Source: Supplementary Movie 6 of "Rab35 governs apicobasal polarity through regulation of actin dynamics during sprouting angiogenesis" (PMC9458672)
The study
The authors ask what the small GTPase Rab35, a membrane-trafficking regulator, does in endothelial cells during the sprouting of new blood vessels. They use human umbilical vein endothelial cells (HUVECs), in 3D sprouts and in flat 2D culture, and zebrafish.

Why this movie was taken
It tests how Rab35 relates to the branched actin network. A HUVEC in 2D culture expresses TagRFP-Rab35 (red) and GFP-LifeAct, a marker of filamentous actin (green); overlap looks yellow. The figure legend for this experiment names different tags (GFP-Rab35, TagRFP647-LifeAct); the colours here follow the movie's own description. The cell is filmed live before and after adding CK-666, an inhibitor of the Arp2/3 complex, which makes branched actin. Single panel, 60 frames, 5 s apart, printed clock 0 to 295 s. The label "+CK-666" is absent in the first frame and present in the last; the methods give about 1 min of baseline and 1 µM drug. No scale bar is visible.

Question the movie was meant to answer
Does the distribution of Rab35 or of actin in the cell differ before and after CK-666, and if so how, where and when?

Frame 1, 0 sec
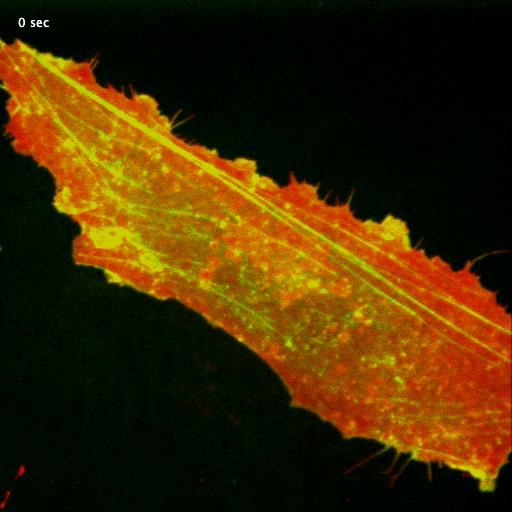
This endothelial cell builds its actin in two main ways. Arp2/3 nucleates branches from existing filaments, and these dense networks push out lamellipodia and ruffles; long, unbranched filaments are bundled, typically with myosin, into stress fibres that carry tension. Rab35, when GTP-bound, sits on the plasma membrane and endosomes, and in other cells it recruits effectors that influence actin. CK-666 holds Arp2/3 in its inactive state, so adding it asks whether Rab35's location depends on branched actin; stress fibres should be less directly affected.

Before drug, the cell is spread, elongated and making small local protrusions. LifeAct marks long stress fibres running along the cell axis, most strongly near one long edge. It also fills short, blunt lobes along both margins and a few patches just inside the edge, where Rab35 is strong too; these are probably Arp2/3-built lamellipodia and ruffles. Thicker, folded membrane could raise both signals there without any binding. Rab35 also covers the whole cell and extends into thin filopodia or retraction fibres, as expected of a membrane-associated pool, although overexpression may add a cytosolic one. Small puncta in the interior carry Rab35, LifeAct or both, and may be endosomes or actin patches. The marginal lobes are the places to watch.

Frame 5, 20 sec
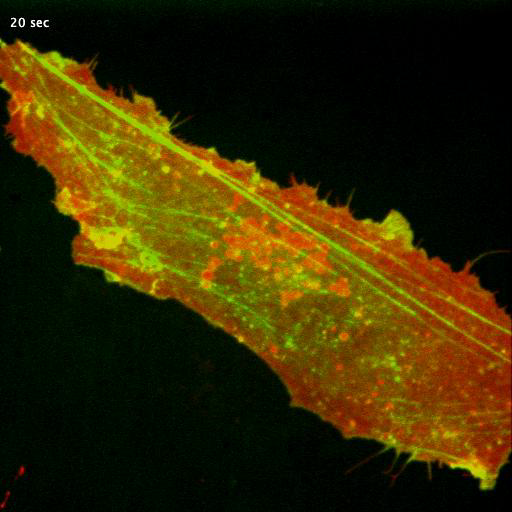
The cell is still in its untreated baseline, and its branched-actin sites are already turning over within seconds. The largest lobe on the long edge beside the stress fibres pushes out slightly and fans wider, still rich in LifeAct and Rab35, as expected if Arp2/3 is adding filaments against the membrane. On the opposite side, one patch just inside the margin opens from a solid spot into a LifeAct-rich ring, and a small curved fold carrying both markers forms at the nearby edge. These are probably ruffles or cup-like folds. The stress fibres hold their positions, as stable tension-bearing bundles should.

Rab35's displayed signal falls by about a fifth across the cell in 20 s while LifeAct stays level, so TagRFP bleaching is the likeliest cause. A central cluster of round, Rab35-rich compartments, probably endosomes, now stands out, mainly because its surroundings dim. These compartments sit near the top of the display range, so a real gain or small loss there would not show. Movement from membrane to endosomes is therefore untested here, and later Rab35 loss must exceed this drift to count as a response.

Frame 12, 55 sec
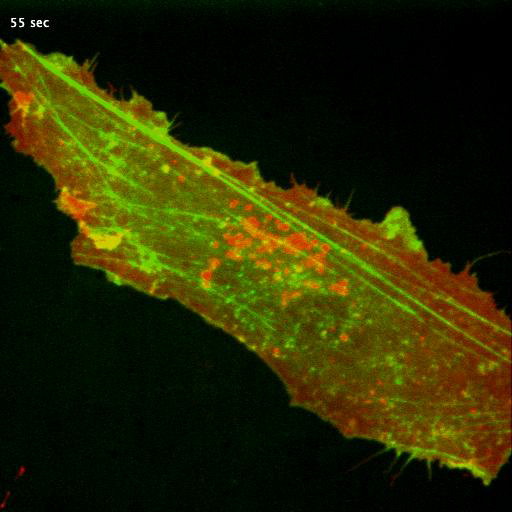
The cell is still untreated, with no drug label yet, and its branched-actin sites keep remodelling without Arp2/3 inhibition. The large lobe beside the stress fibres changes from a broad fan to a narrower peak and extends its LifeAct-rich base along the edge, so assembly is probably shifting sideways. On the opposite margin, one lobe loses much of its LifeAct while keeping strong Rab35, whereas the neighbouring patch keeps both. Actin there may be disassembling faster than Rab35 leaves the membrane, so the two markers need not turn over together. The nearby LifeAct ring loses its clear outline and becomes an irregular mesh. Stress fibres hold their positions.

Rab35's diffuse signal keeps falling across the cell while LifeAct persists, which favours TagRFP bleaching over a focus shift. The central Rab35 compartments separate into distinct round bodies as the haze around them fades. The brightest still sit near the top of the display range, so their steadiness cannot show whether they gain or lose Rab35. Both the fading and this lobe-by-lobe actin turnover belong to the baseline.

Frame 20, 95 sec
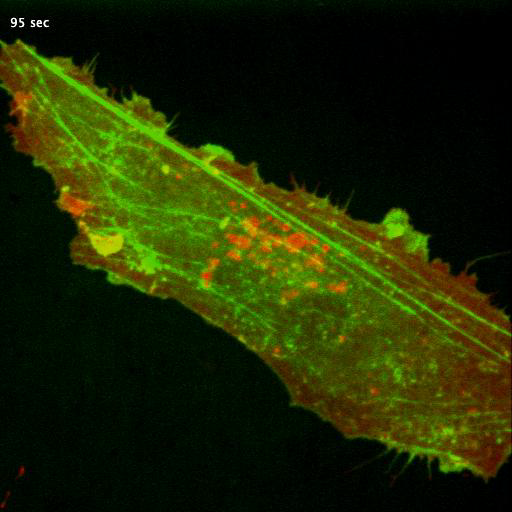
The cell still starts new branched-actin protrusions: no drug label has appeared at 95 s, so this counts as baseline, and if CK-666 has already been added, it has not yet stopped assembly. A smooth LifeAct-rich lobe swells out along the stress-fibre edge where the margin had been low, and another forms beside the filopodia on the opposite edge. The large lobe divides into a rounded tip and a shoulder, continuing its sideways spread. One lobe near the cell's narrow end flattens and loses LifeAct, so growth and collapse coexist.

The patch carrying both markers becomes larger and smoother, probably a ruffle or cup folding over, while the mesh beside it contracts into a compact LifeAct clump. The newest lobes are rich in LifeAct but not obviously in Rab35, so fresh actin assembly need not bring strong Rab35 enrichment, although bleaching of TagRFP makes this uncertain. Rab35's central compartments stay clustered, and its overall fading continues gradually, without a step suggesting a drug response.

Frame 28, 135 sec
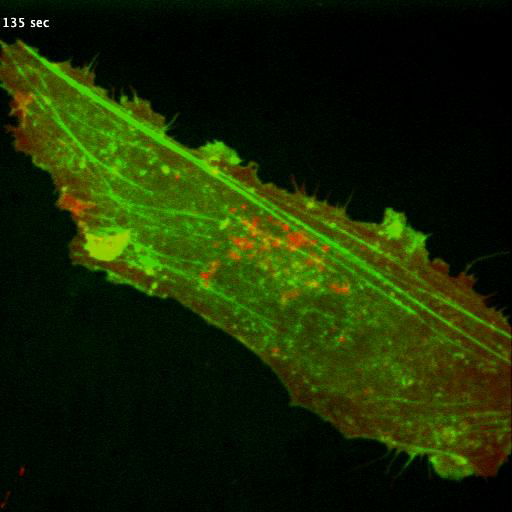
The cell is still expanding actin-rich protrusions at 135 s with no drug label, so branched assembly probably continues and this remains baseline. The patch carrying both markers spreads steadily inward from the margin into a broad sheet, and the lobe beside the filopodia enlarges with a LifeAct-rich arc at its base. On the stress-fibre edge, the newer lobe extends and its smooth rim turns ragged, while the older large lobe becomes angular, as ruffles do when assembly turns patchy. The lobe near the narrow end keeps losing LifeAct, leaving short spikes.

Rab35 spreads with the growing patch, so it accompanies this membrane, though folded membrane could still explain both signals. The patch shifts toward LifeAct, through added actin, TagRFP bleaching or both. Its neighbour still holds Rab35 with little LifeAct, again separating the two markers. Nearer the narrow end, interior LifeAct mesh breaks into puncta, probably short-lived actin patches. Stress fibres hold, and Rab35's central compartments fade in place.

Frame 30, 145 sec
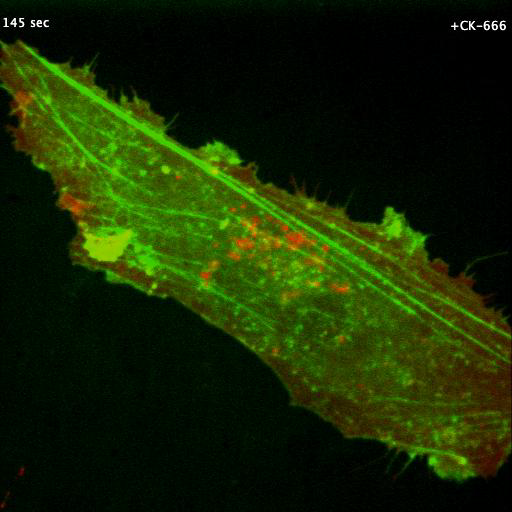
The cell shows no response to the Arp2/3 inhibitor yet, and at this frame it may not have met it. The +CK-666 label is absent at 140 s and present at 145 s, so everything up to 140 s, including the growth of the patch carrying both markers, is baseline. That is longer than the roughly 1 min given in the methods. The label dates the addition only loosely: in the companion movie of the DENNd1c-expressing cell it is printed from the first frame, while actin lobes are still active. Here the cell changes no more than between any two baseline frames.

The LifeAct-rich lobes on both margins, the broad patch and its neighbouring clump all persist. A lag is expected even after addition: CK-666 must enter the cell and stabilise Arp2/3 in its inactive state, which blocks new branches without directly cutting old ones. Existing networks should then shrink as they disassemble without replacement.

Rab35 keeps its places in the patch, the LifeAct-poor neighbouring lobe and the central compartments, and stress fibres hold. This is the reference state: a drug effect should show as several lobes losing LifeAct together, rather than the one-by-one growth and collapse seen before.

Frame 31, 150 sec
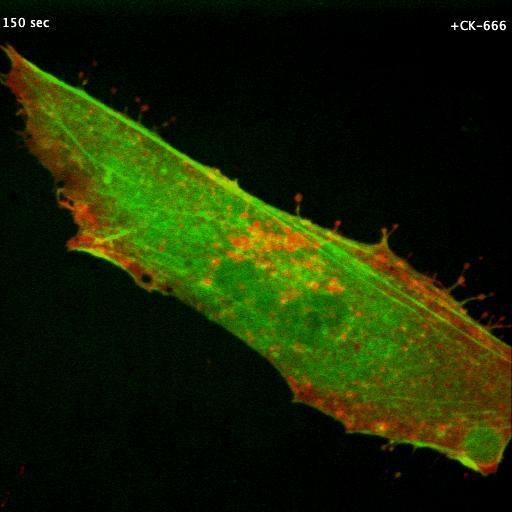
The cell has lost its branched-actin sites on both margins together, the synchronous change expected of Arp2/3 inhibition. LifeAct-rich lobes and the broad patch are gone, the cell's footprint is 16% smaller, and fine retraction fibres tipped with Rab35-bearing beads remain. So much change in 5 s is implausible, and filming was probably paused during drug addition. In the companion DENNd1c cell, filmed continuously, a LifeAct lobe took about a minute to fade, so the speed here cannot be read.

Interior LifeAct puncta and mesh give way to a diffuse signal, probably because LifeAct is released from lost filaments or binds actin monomers. The main edge bundle survives, but inner stress fibres weaken. A higher focus may contribute, since the nucleus-like dark areas are sharper. A smooth round body filled with LifeAct, with Rab35 along its base, already sits at the far corner.

Rab35 does not leave with the actin. Its margin signal rises from about 1.2 to 1.5 times that of the interior while LifeAct's falls from 1.0 to 0.85, and the edge beside the lost patch stays Rab35-rich. Some of this could be membrane packed into a retracted, thicker margin. Central compartments look brighter, but a smaller footprint, refocusing or a pause in bleaching could explain that.

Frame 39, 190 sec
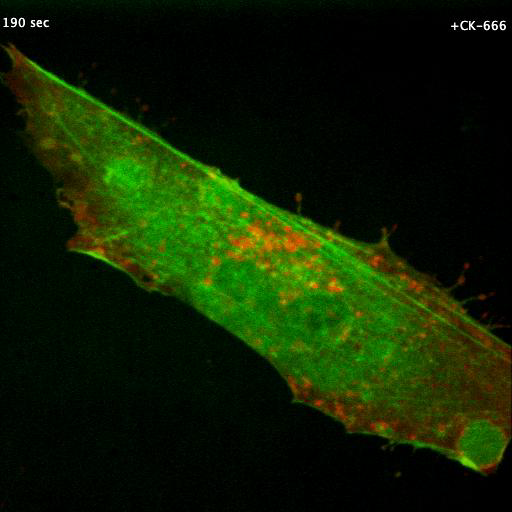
The cell still makes no new branched-actin protrusions 45 s after the label appeared. Both margins stay drawn in, with no LifeAct-rich lobes regrowing, in contrast to the constant baseline turnover and as expected if Arp2/3 stays blocked. The main edge bundle holds, while a thin interior fibre and a short streak near the narrow end weaken.

What does grow is rounded and diffuse. The smooth body at the far corner swells; its inside is filled with LifeAct and increasingly poor in Rab35, while Rab35 borders it on the cell side and at its base. From about 170 s, a second rounded LifeAct-rich area emerges in the interior near the narrow end, and by 190 s a fainter third one shows beside the main edge bundle. These are probably blebs or domes of cytosol pushed out by contractile pressure, as other cells can do when Arp2/3 is inhibited (PMC4072770), although local thickening could look similar.

Rab35 fades along the margins and in the beads on retraction fibres faster than in the interior, while its central compartments stay in place and stand out more. Without clear brightening there, bleaching together with a thinning or slightly defocused margin explains this as well as transfer inward.

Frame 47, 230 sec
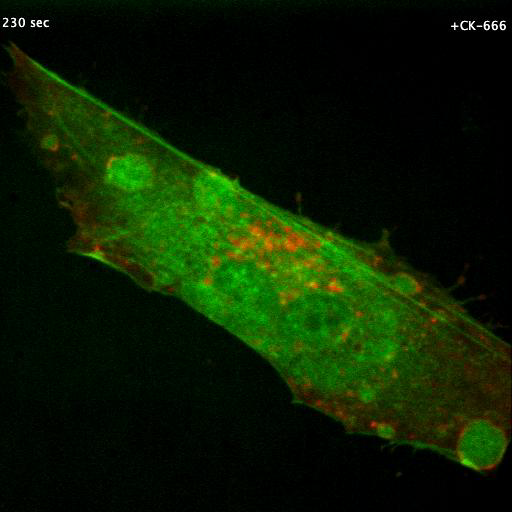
The cell now carries rounded, cytosol-filled domes, still with no LifeAct-rich lobes regrowing. The interior dome near the narrow end sharpens from a hazy patch into a distinct round body, and from about 210 s Rab35 collects along one side of it as an arc. The far-corner body stops enlarging at about 200 s and its Rab35 border grows clearer as its inside loses Rab35 signal. The dome beside the main edge bundle also gains a clearer outline, and smaller round bodies sharpen near both margins. A Rab35-lined membrane around LifeAct-filled contents favours blebs over simple thickening, and argues against fluid-filled vacuoles, which should exclude LifeAct.

Probably the weakened cortex lets myosin-driven pressure lift the membrane; Arp2/3 inhibition loosens cortex from membrane in epithelial cells (PMC4072770). However, no comparable domes are evident in three companion cells given CK-666, so handling, light or this cell's own state may be needed too. LifeAct forms no continuous rim, so cortex rebuilding may be slow.

Rab35 can therefore mark membrane without obvious branched actin, though membrane seen edge-on would also look brighter. Elsewhere on the margins it keeps fading, while its central compartments and the main edge bundle hold.

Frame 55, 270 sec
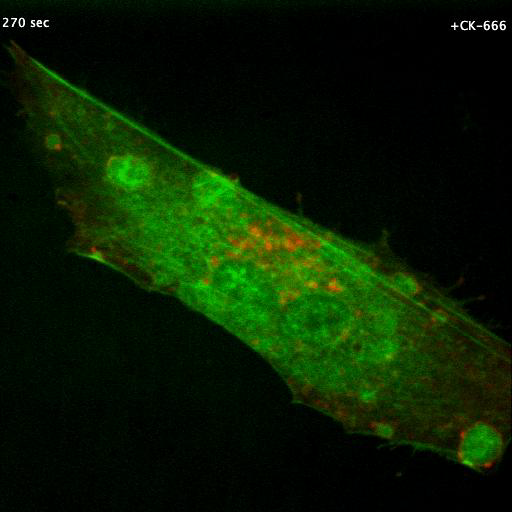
The cell's domes stop growing and begin to draw in, while branched-actin protrusions still fail to return. The far-corner body shrinks from about 240 s, its LifeAct becomes more concentrated, and by 250 s its Rab35 outline breaks into separate spots along its sides and base. The small round body near the narrow end also becomes more compact. In the interior dome, which keeps nearly the same outline, LifeAct gathers from an even fill into bright clumps while the Rab35 arc fades. From about 240 s, LifeAct in the dome beside the main edge bundle resolves into short bars, and a star-shaped LifeAct cluster brightens over one nucleus-like dark area.

This fits late-stage blebs: in melanoma cells, a contractile cortex reassembles in blebs before they retract, built by the formin mDia1 as well as Arp2/3 (PMC4110400), and CK-666 should spare the formin. The clumps and bars may be such new filaments, but no continuous rim forms, so falling pressure or a focus change remains possible. The Rab35 spots could be membrane folding or gathering into vesicles as the surface shrinks.

Rab35's central compartments hold their places without brightening while its marginal signal fades further, so continued transfer inward is not demonstrated. The main edge bundle persists.

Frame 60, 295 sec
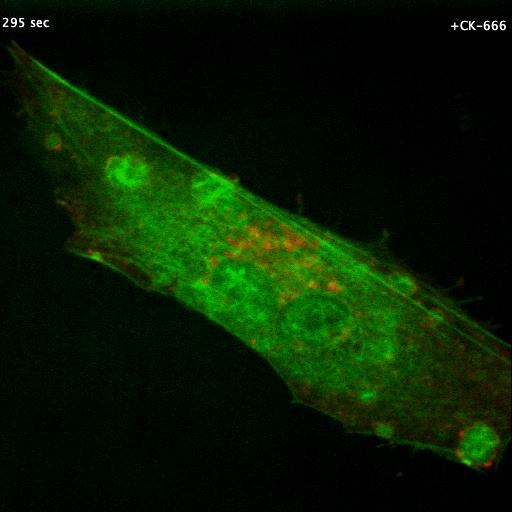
The cell appears to rebuild filaments inside its domes without recovering branched-actin lobes at its margins. In the far-corner body, which draws in only slightly further, LifeAct changes from a lumpy fill to a coarse mesh. In the interior dome it stays gathered in clumps toward one side, and the bars beside the main edge bundle and the star-shaped cluster persist, so these are lasting structures. This strengthens the case for filament reassembly in stalled blebs, probably by formins, although some focus drift is possible because a nucleus-like oval also sharpens.

Rab35 persists as spots around the corner body and a faint arc on the interior dome. Its central compartments stay in place but dim slightly, so nothing here shows continuing inward transfer.

Overall, actin lobes were lost across the drug addition while Rab35 stayed at the retracted margin, which argues against branched actin holding Rab35 there. The companion cell expressing Arp2 agrees: Arp2 left its edge after CK-666, but Rab35 enrichment there did not fall. In this cell marginal Rab35 later faded to near the interior level, which bleaching, thinning or slow release could explain. One cell, an apparent filming gap and no vehicle control limit the reading.

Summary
This endothelial cell uses Arp2/3-branched actin for marginal lobes and ruffles, and unbranched bundles for stress fibres. Rab35 occupies the surface membrane and a central cluster of probable endosomes. From 0 to 140 s, before the drug label, LifeAct-rich lobes grew and collapsed one by one while stress fibres held. One ruffle-like patch carrying both markers spread into a broad sheet by 135 to 145 s. Diffuse Rab35 faded throughout while LifeAct did not, so mostly from bleaching.

The +CK-666 label appeared at 145 s with the lobes still present and the cell unchanged. By 150 s the lobes and patch were gone, the footprint was 16% smaller, inner stress fibres had weakened and interior LifeAct was diffuse. So abrupt a change suggests a pause in filming. Rab35 stayed at the retracted margins. No lobes regrew by 295 s. Instead, rounded, LifeAct-filled domes appeared, probably blebs. The corner dome was present at 150 s, already bordered in part by Rab35, enlarged until about 200 s and shrank from about 240 s. From then LifeAct gathered into clumps, bars or mesh in several domes, perhaps a cortex being rebuilt.

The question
Partly answered. Both distributions differ after CK-666, but not in the same way. Comparing 145 with 150 s, actin loses its marginal lobes, the broad patch and the interior puncta together, while the main edge bundle survives. Rab35 loses the sheet-like patch but not the margin: its edge signal goes from about 1.2 to 1.5 times the interior level, while LifeAct's goes from 1.0 to 0.85. Rab35's peripheral enrichment therefore does not appear to need branched actin, although membrane packed into the retracted margin could raise it. A companion cell supports this: after CK-666, Arp2 left the edge within about a minute and Rab35 enrichment there did not fall. Here, marginal Rab35 then declined to about 1.1 times the interior by 295 s; bleaching, margin thinning, focus or slow release could each contribute. Response speed is unreadable across the apparent gap; in a companion cell a LifeAct lobe took about a minute to fade. Transfer of Rab35 to endosomes is not shown, since the compartments were at the display ceiling early on and only dimmed within each filmed stretch. One cell without a vehicle control cannot exclude handling effects.

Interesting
First, Rab35 borders domes filled with LifeAct (from 150 s at the corner, about 210 s in the interior), then breaks into spots on the shrinking corner dome (250 to 295 s). Rab35 could help recover bleb membrane, or membrane could simply be folding. The outline is clear, its function a guess. No comparable domes are evident in three companion cells given CK-666, so the drug alone may not produce them. Test: a neutral membrane marker, vehicle control, myosin inhibition and Rab35 knockdown.

Second, LifeAct gathers into clumps, bars and mesh inside domes from about 240 s despite continued CK-666. Formins may be rebuilding the cortex; in melanoma blebs the formin mDia1 and Arp2/3 nucleate most of it (PMC4110400). Confidence is moderate, since focus may have drifted. Test: z-stacks with the formin inhibitor SMIFH2 (which also affects myosins), confirmed by formin knockdown.

Third, before drug, one marginal lobe lost LifeAct but kept strong Rab35 (55 to 145 s), while new lobes were LifeAct-rich with little obvious extra Rab35 (95 s). This anticipates the drug result: Rab35 may outlast actin on some membrane, so neither marker strictly predicts the other. The separation is fairly sure, although bleaching weakens the new-lobe evidence. Test: membrane-normalised imaging with swapped tags and a sensor for active Rab35.

